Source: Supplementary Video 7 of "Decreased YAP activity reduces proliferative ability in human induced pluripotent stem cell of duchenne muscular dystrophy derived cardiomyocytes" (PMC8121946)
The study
The authors make cardiomyocytes from induced pluripotent stem cells (iPSCs) of a patient with Duchenne muscular dystrophy (DMD; deletion of exons 48–54 of the DMD gene, dystrophin lacking). They study the actin cytoskeleton, the transcriptional cofactor YAP and proliferation, and test lysophosphatidic acid (LPA), a lipid mediator that acts through G protein-coupled receptors.

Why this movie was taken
It is one of a pair of live recordings of DMD iPSC-derived cardiomyocytes before and after 1 µmol/L LPA. From the order in the text this should be the recording before LPA; the file has no treatment label, and the journal once replaced Video 7 because it duplicated Video 8, so this is not fully certain. Single panel. Red is LifeAct-TagRFP, which labels filamentous actin. Cardiomyocytes were identified by a separate EGFP reporter, not shown here. Cells were imaged about 24 h after seeding on glass, by confocal microscopy with 1 µm z-slices, one time point per minute; the printed clock runs from 0 to 30 min. Scale bar 10 µm.

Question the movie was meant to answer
How do the actin filaments behave over time, at the cell edge and elsewhere in the cell, in this condition?

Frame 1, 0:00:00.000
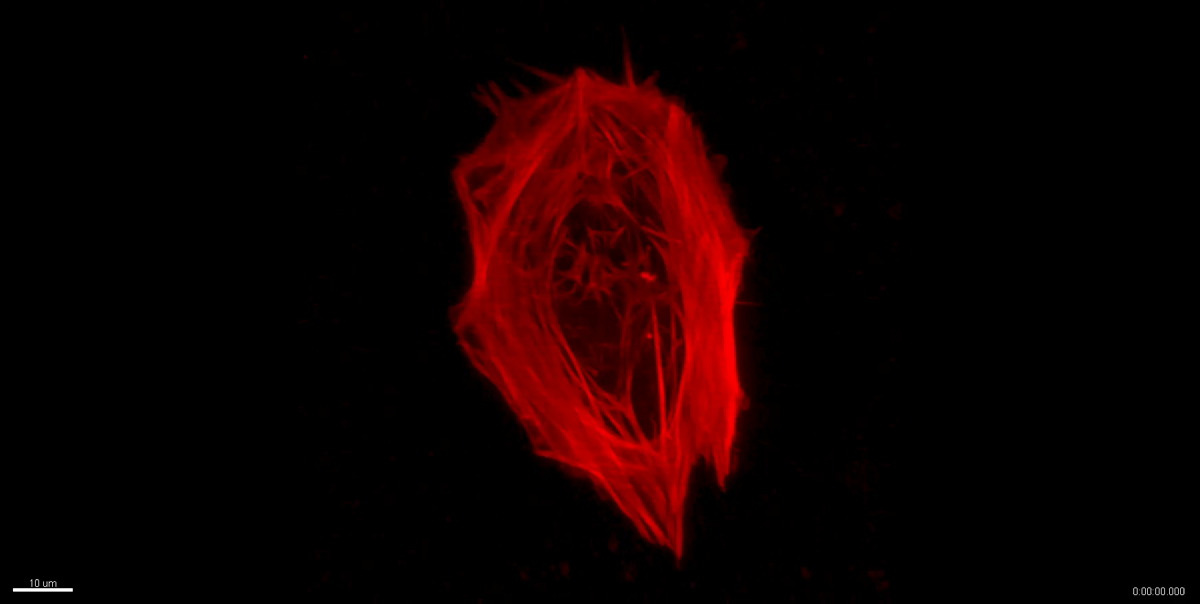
This patient-derived cardiomyocyte has spread on glass and appears to hold itself under tension with stress-fibre-like actin bundles. LifeAct shows thick parallel cables along both flanks of a cell about 80 µm long, converging on a pointed tip. Between the tips, parts of the margin curve inward, as expected where contractile bundles pull between adhesions, although neither adhesions nor myosin are labelled. Fine spikes at the opposite end could be filopodia or retraction fibres; one frame cannot say which. The flank cables surround an actin-poor centre, probably over the nucleus and thick cell body, crossed by a few thin cables and a patch of short, branching filaments. I see no clear sarcomeric striation, so this actin looks more like that of a spread, immature cell than of aligned myofibrils.

In healthy cardiomyocytes, dystrophin ties cortical actin through the dystroglycan complex to the extracellular matrix. This cell lacks that link, but integrin adhesions can still anchor bundles. In many cells, actin tension favours nuclear YAP and proliferation, and LPA can raise it through G12/13 and RhoA. This recording, probably made before LPA, tests how much the edge and interior filaments remodel at baseline. Abundant F-actin here says nothing yet about turnover.

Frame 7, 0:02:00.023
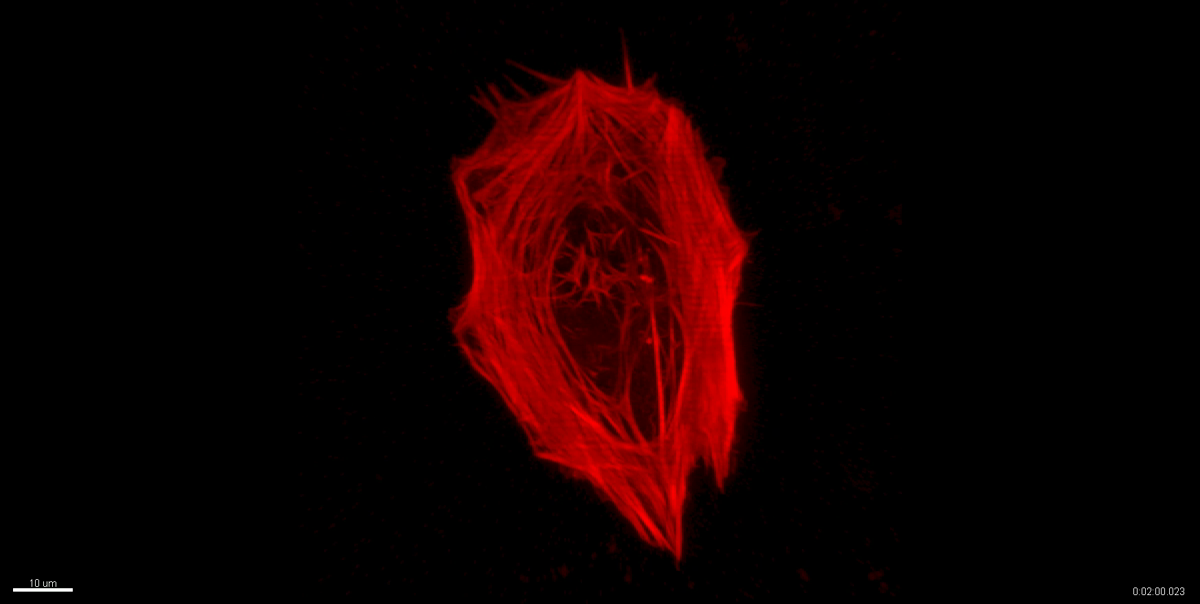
The cell holds its shape and anchorage over these two minutes, so its contractile load and its adhesions seem to be in balance, but the actin seen on one shoulder changes. At the start one straight oblique band runs from the blunt end's apex toward the concave margin; by two minutes a looser, more even set of curved fibres shows there instead. LifeAct brightens by roughly 7% across the cell in the same minute and the cables look crisper everywhere, while the margin and the band's ends do not move. A stack taken at a slightly different depth would explain all of this without any bundle coming apart, so I would not read it as relaxation. The fine cross-lines on the flank are likewise not evidence of sarcomeres.

The branching filaments over the actin-poor centre keep their pattern, so this patch is not rearranging quickly. The edge spikes persist with little change in length. Active filopodia in many cells extend or retract by micrometres within a minute, so anchored spikes or retraction fibres become somewhat more likely. Stable bundles can still exchange actin subunits, which uniform LifeAct labelling cannot reveal.

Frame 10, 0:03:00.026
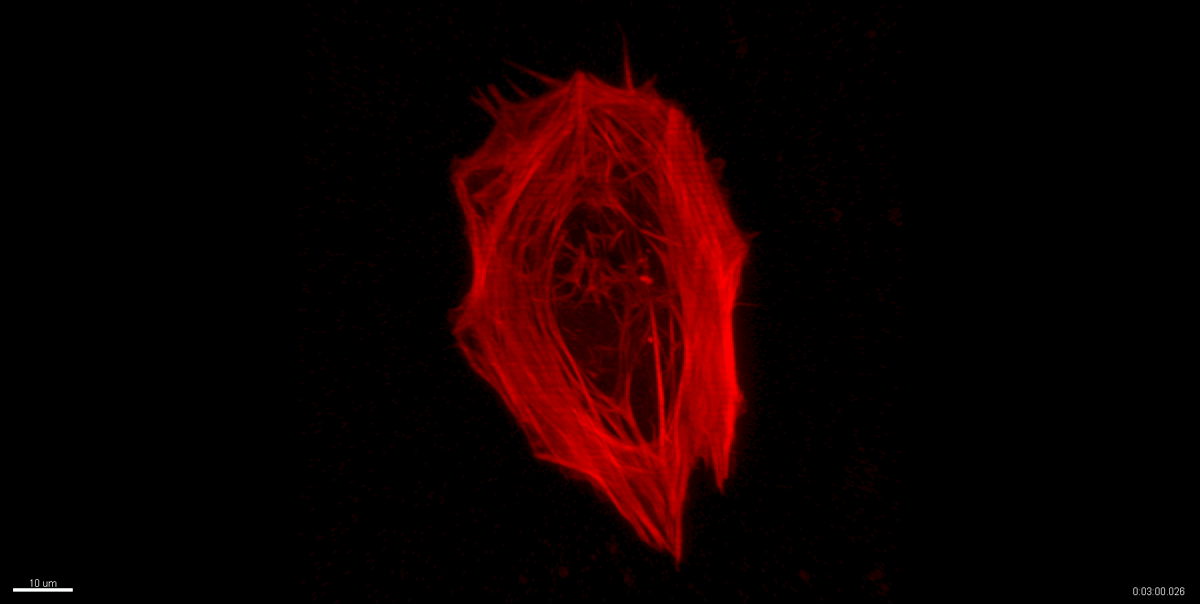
The cell keeps its outline and anchorage for another minute, and the oblique band on the blunt-end shoulder returns. It again looks straight and continuous between the apex and the concave margin, along the same path as at the start, while the looser curved fibres of two minutes ago recede. The tip, the inward-curved margins and the edge spikes stay put. The short branching filaments over the centre keep their layout but look fainter.

A band that fades and returns within two minutes on one path was probably present throughout. LifeAct across the whole cell falls back as the band reappears, which favours a change in the depth sampled over a local event: the straight band and the curved fibres may lie at different heights. Existing bundles could also have tightened under myosin tension, or a beat could have been caught partway, since one stack per minute cannot resolve contraction, but neither the margin nor the band's anchorages moved inward. New actin assembly is not needed. The spikes' continued stability still favours anchored fibres over active filopodia.

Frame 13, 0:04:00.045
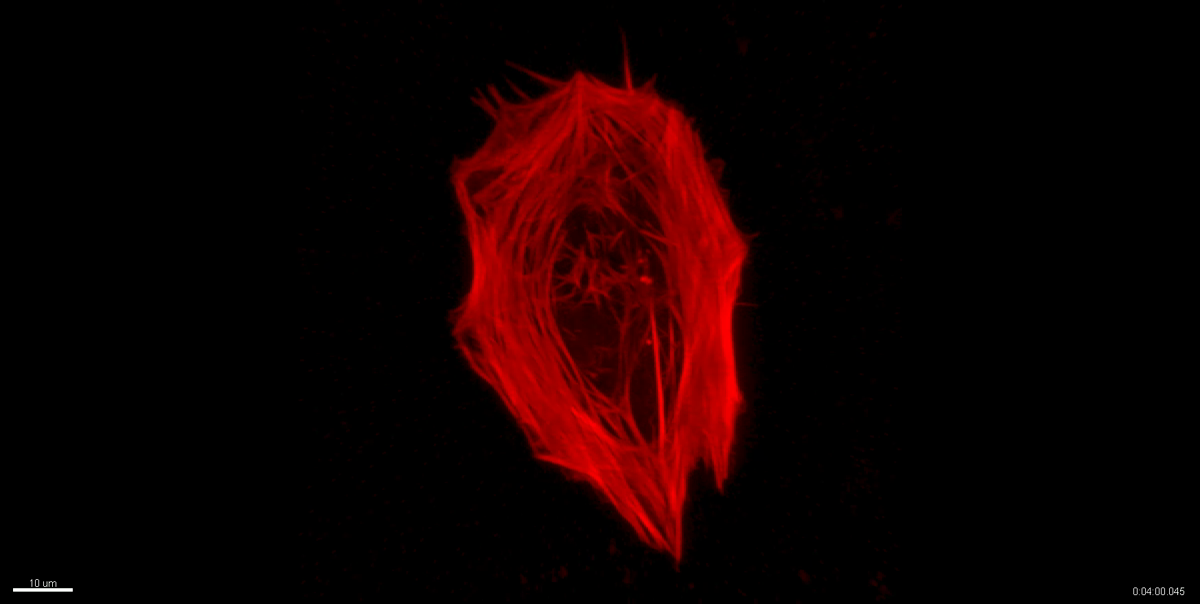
The cell keeps its anchorage and outline, and the oblique band fades again. The cables between the blunt end's apex and the concave margin look like a looser, more even set of curved fibres, as they did at two minutes, and LifeAct across the cell has brightened by about the same amount as then. Two alternations coupled to whole-cell brightness fit a shift in sampled depth better than repeated tightening or assembly of a bundle, although one stack per minute cannot exclude small contractions. The regular cross-lines on the flank have largely faded too, while the long cables beneath them remain, which supports treating those lines as an imaging pattern, not sarcomeres.

Over the actin-poor centre, the short branching filaments, the small bright actin spots beside them and the long straight cable all keep their positions. With the edge spikes also in place, this interval shows no clear net remodelling. The bundles probably still exchange subunits within a stable, anchored framework, but LifeAct cannot show that.

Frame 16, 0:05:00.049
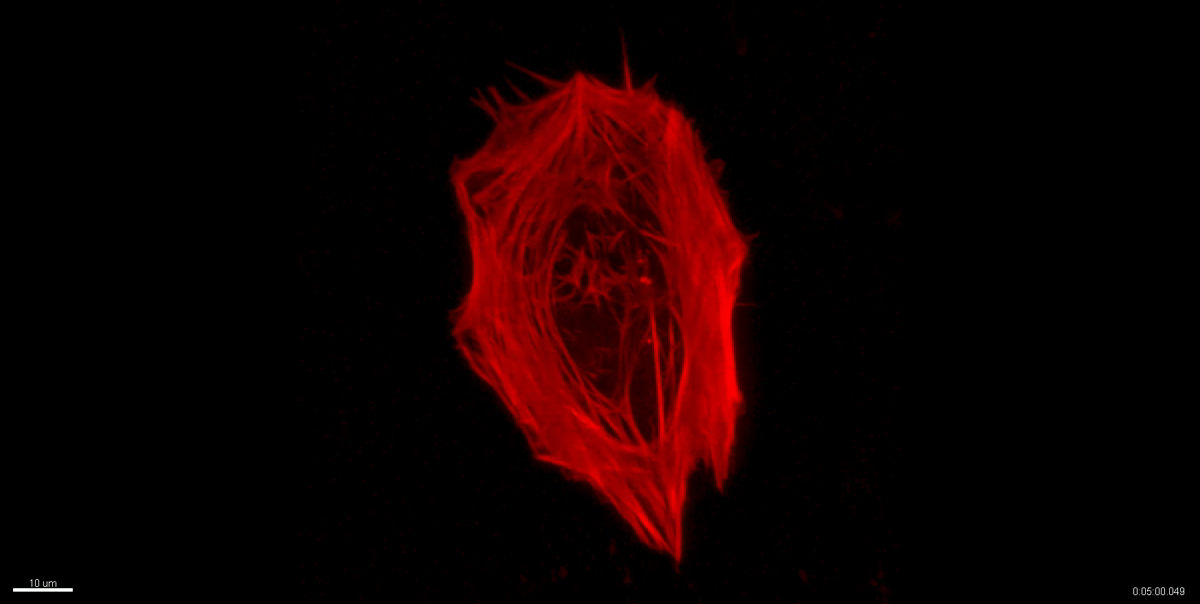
The cell again keeps its framework unchanged: the flank cables, the concave margins, the tip and the edge spikes stay in place. The loose curved fibres on the blunt-end shoulder also stay as they were, with the oblique band still faint.

The persistence of the central actin is more informative. The brightest spot, beside the branching patch, has been there since the recording began, as a closely joined pair that keeps its place in the mesh, and the smaller spot by the long straight cable has stayed within about half a micrometre. In yeast, endocytic actin patches last only about 20 seconds (PMC6977972), so these are more likely longer-lived structures, perhaps small actin aggregates or the anchored ends of fine cables. The branches around them also keep their junctions, which suggests a crosslinked or tethered mesh. Their subunits may still be exchanging, but at this sampling neither the edge nor the interior shows net remodelling.

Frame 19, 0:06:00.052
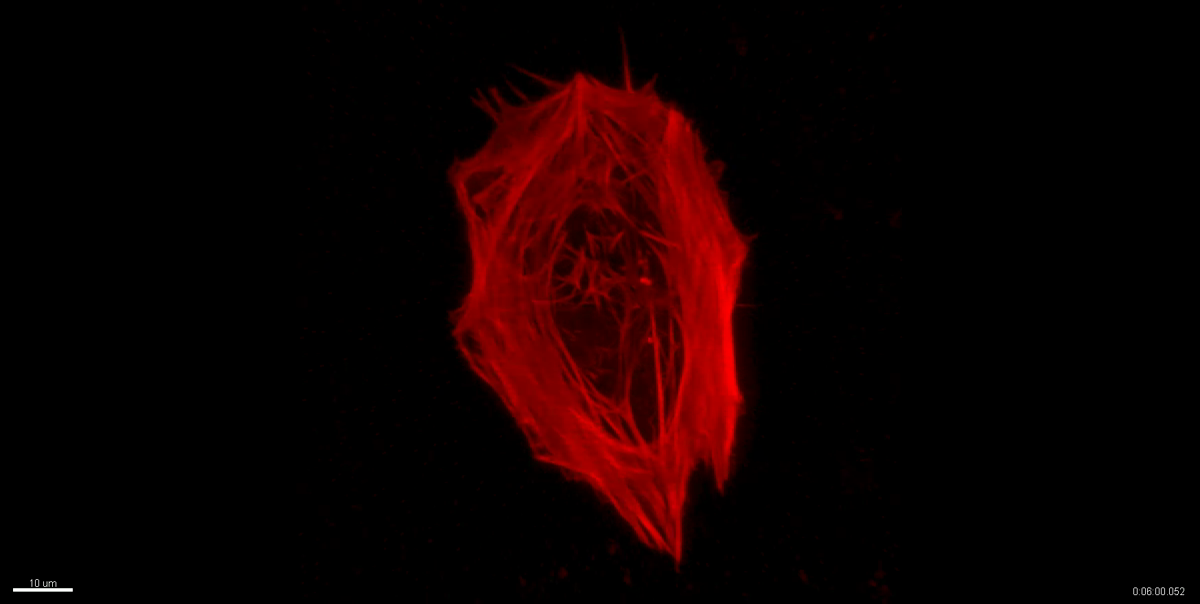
The cell keeps its anchored framework while the straight oblique band becomes prominent again on the blunt-end shoulder and the loose curved fibres recede. The concave margin, its corner anchorages, the tip and the edge spikes stay put, so no inward pull accompanies the change.

As before, LifeAct across the cell dims as the band appears, by about 6% in this minute, and the flank cables blur, while the central branches, bright spots and long straight cable stay about as clear. Flank and centre therefore respond differently, as expected if they lie at different heights and each stack samples them unevenly. The band has now come and gone along one path several times in step with overall brightness, which makes switching of one flank between two mechanical configurations unlikely. Cardiomyocytes beat over seconds or less, so a contraction caught by chance cannot be excluded, but no margin movement supports one and no calcium or myosin signal tests it.

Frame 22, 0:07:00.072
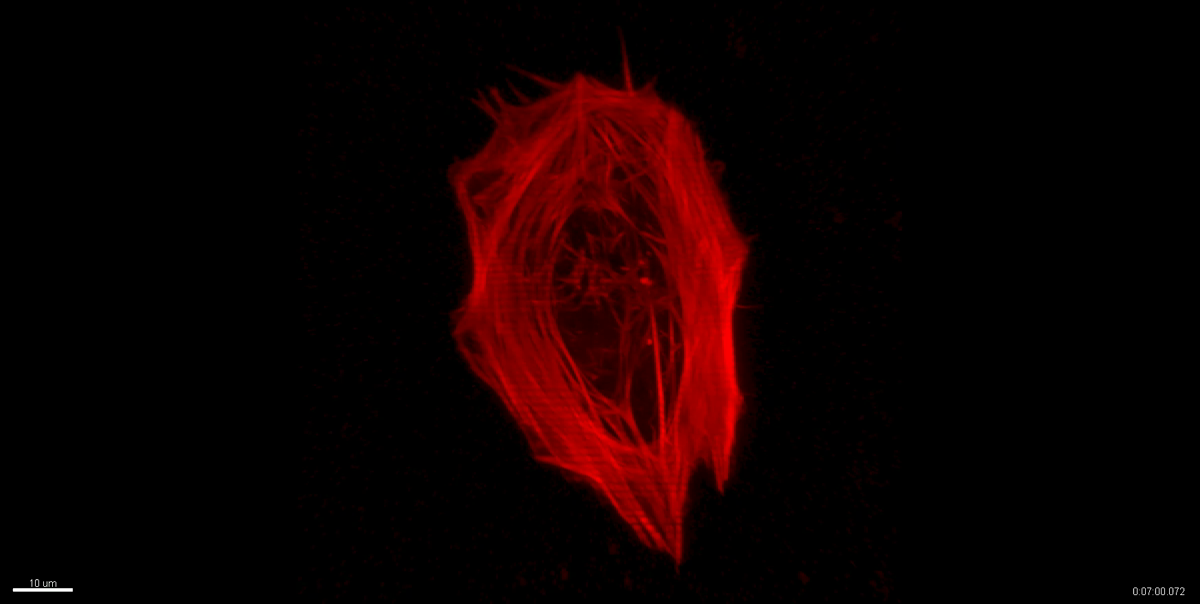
The cell keeps its framework anchored, and the oblique band on the blunt-end shoulder stays prominent for a second minute, now slightly sharper, without visible movement of the tip, marginal corners or edge spikes. Along the flank below the concave margin, parallel cables resolve singly, but their courses match those seen in the blurrier bundle a minute ago, so this is not evidence of new assembly.

Strong cross-lines have returned on this flank and run straight into the central mesh, where they break the branches into beads and make them look fainter. They run the same way whatever the direction of the cables, so they are not sarcomeres, and the apparent fading of the branches is not disassembly: the bright spots and the long straight cable beside them stay clear and in place. The band's persistence while whole-cell LifeAct stays low repeats the earlier pairing of these two features, so depth sampling still explains it without net actin turnover. Beating remains possible but is not needed.

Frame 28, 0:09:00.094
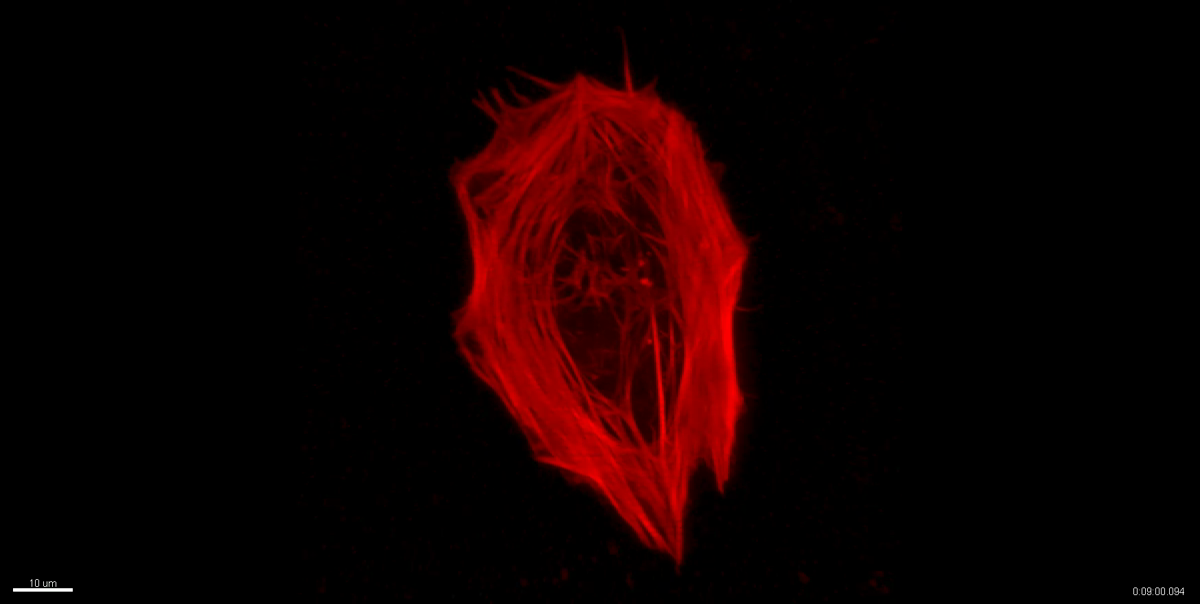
The cell keeps its anchored framework through these two minutes, with no net gain or loss of bundles. The tip and concave margins hold their places. The oblique band on the blunt-end shoulder fades gradually, still visible at eight minutes and mostly replaced by curved fibres at nine, as LifeAct across the cell brightens again. A slow, graded exchange of this kind is not what a beat would produce and fits a slow change in the depth sampled.

Over the actin-poor centre, the branching filaments regain contrast along their earlier paths as the cross-lines leave them. Filaments that return with the same junctions were probably there all along, which argues against disassembly and regrowth. The neighbouring bright spots also persist, as expected of long-lived actin rather than brief endocytic patches. At the edge, the small bulge on the flank margin has become smaller since the start of the recording, a modest withdrawal of thin membrane, while the spikes keep nearly the same shape. Subunit exchange within these structures remains untested.

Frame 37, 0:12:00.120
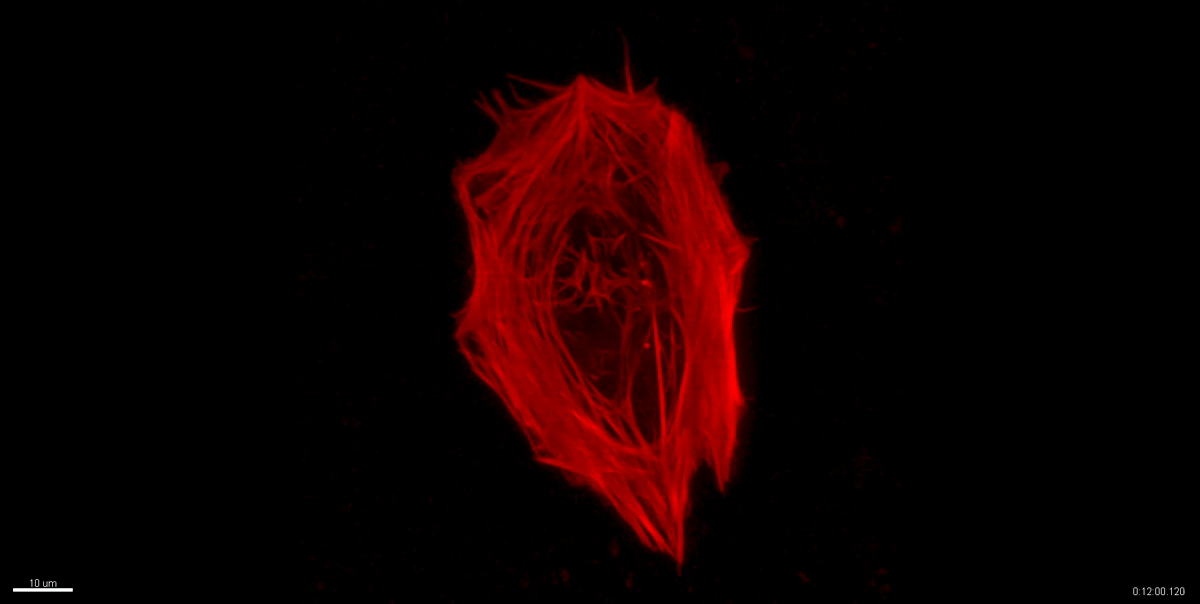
The cell's main framework stays anchored for three more minutes, but its thin protrusions begin to move. The long spike beside the apex swings toward the cell margin: its angle closes by roughly 10 degrees and its shaft drops about 1 µm, most of it between nine and eleven minutes, while its base stays put. A spike that pivots like this is probably not held firmly along its length, so it could be a flexible filopodium or a retraction fibre that has lost part of its attachment. The neighbouring longest spike stays nearly straight. At the corner below the concave margin, the thin veil seen early on has narrowed to a short spike, so membrane there has drawn back slightly.

Inside, the small actin spot beside the long straight cable moves about half a micrometre toward the pointed tip and separates sideways from the cable, while the brightest spot and the branches keep their places. The short oblique filament at the border of the actin-poor centre becomes more distinct, but it has been visible along this path since the start, so it needs no new assembly. Baseline remodelling is thus local and peripheral so far.

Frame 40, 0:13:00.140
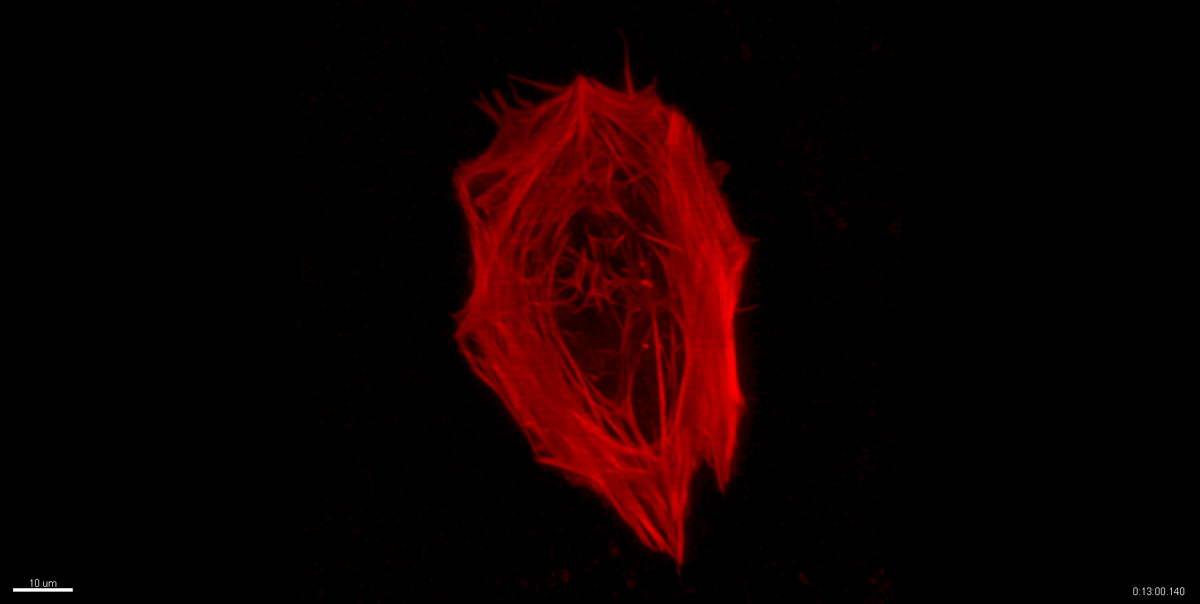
The cell holds its anchored framework for another minute, with no clear net remodelling inside. The tip and concave margins stay in place, the spike beside the apex pauses at its new, lower angle, and the bulge on the flank margin fills out a little without advancing along the edge. On the blunt-end shoulder, the oblique band stands out more against the curved fibres, but its path can already be followed at twelve minutes. LifeAct across the cell dims by a few percent at the same step and the faint cross-lines return, as on earlier occasions, which fits a sampling effect better than a beat, although small contractions between stacks cannot be excluded.

The short oblique filament at the border of the actin-poor centre persists with unchanged brightness, as expected of a stable structure. The branches and the brightest spot beside it also keep their arrangement, as expected of a tethered mesh, and the small spot remains just clear of the long straight cable.

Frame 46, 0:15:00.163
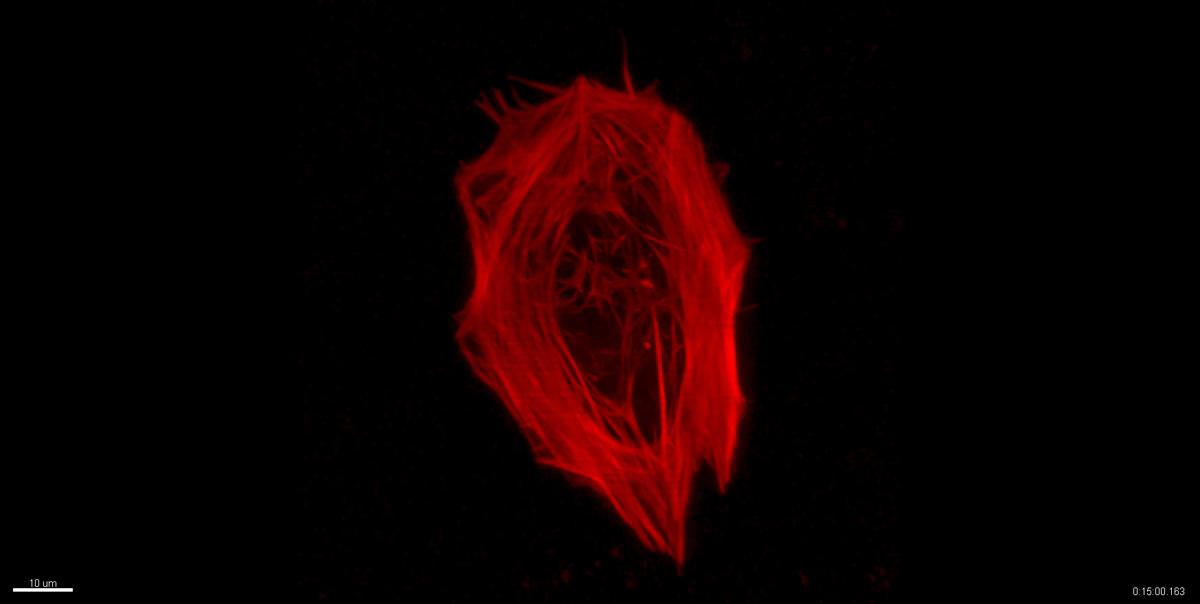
Halfway through the recording, the cell still holds its anchored framework, with no clear net remodelling in these two minutes. The tip and marginal corners keep their places, the spike beside the apex stays at its lowered angle, and the shaft of the longest spike begins to lean slightly toward the apex, by about 0.3 µm at mid-length. The oblique band on the blunt-end shoulder stays prominent at both fourteen and fifteen minutes, longer than a single beat could explain.

The short oblique filament at the border of the actin-poor centre stays in place but loses some contrast, and the nearby branches dim slightly without losing their junctions. This parallel fading points to shared changes in depth sampling, not to loss of one filament. The bright spots and the long straight cable persist.

Such steady anchorage without dystrophin fits integrin adhesions bearing the load, though adhesions are unlabelled. It also does not mean low actin tension, because a balanced, heavily loaded network could look equally still.

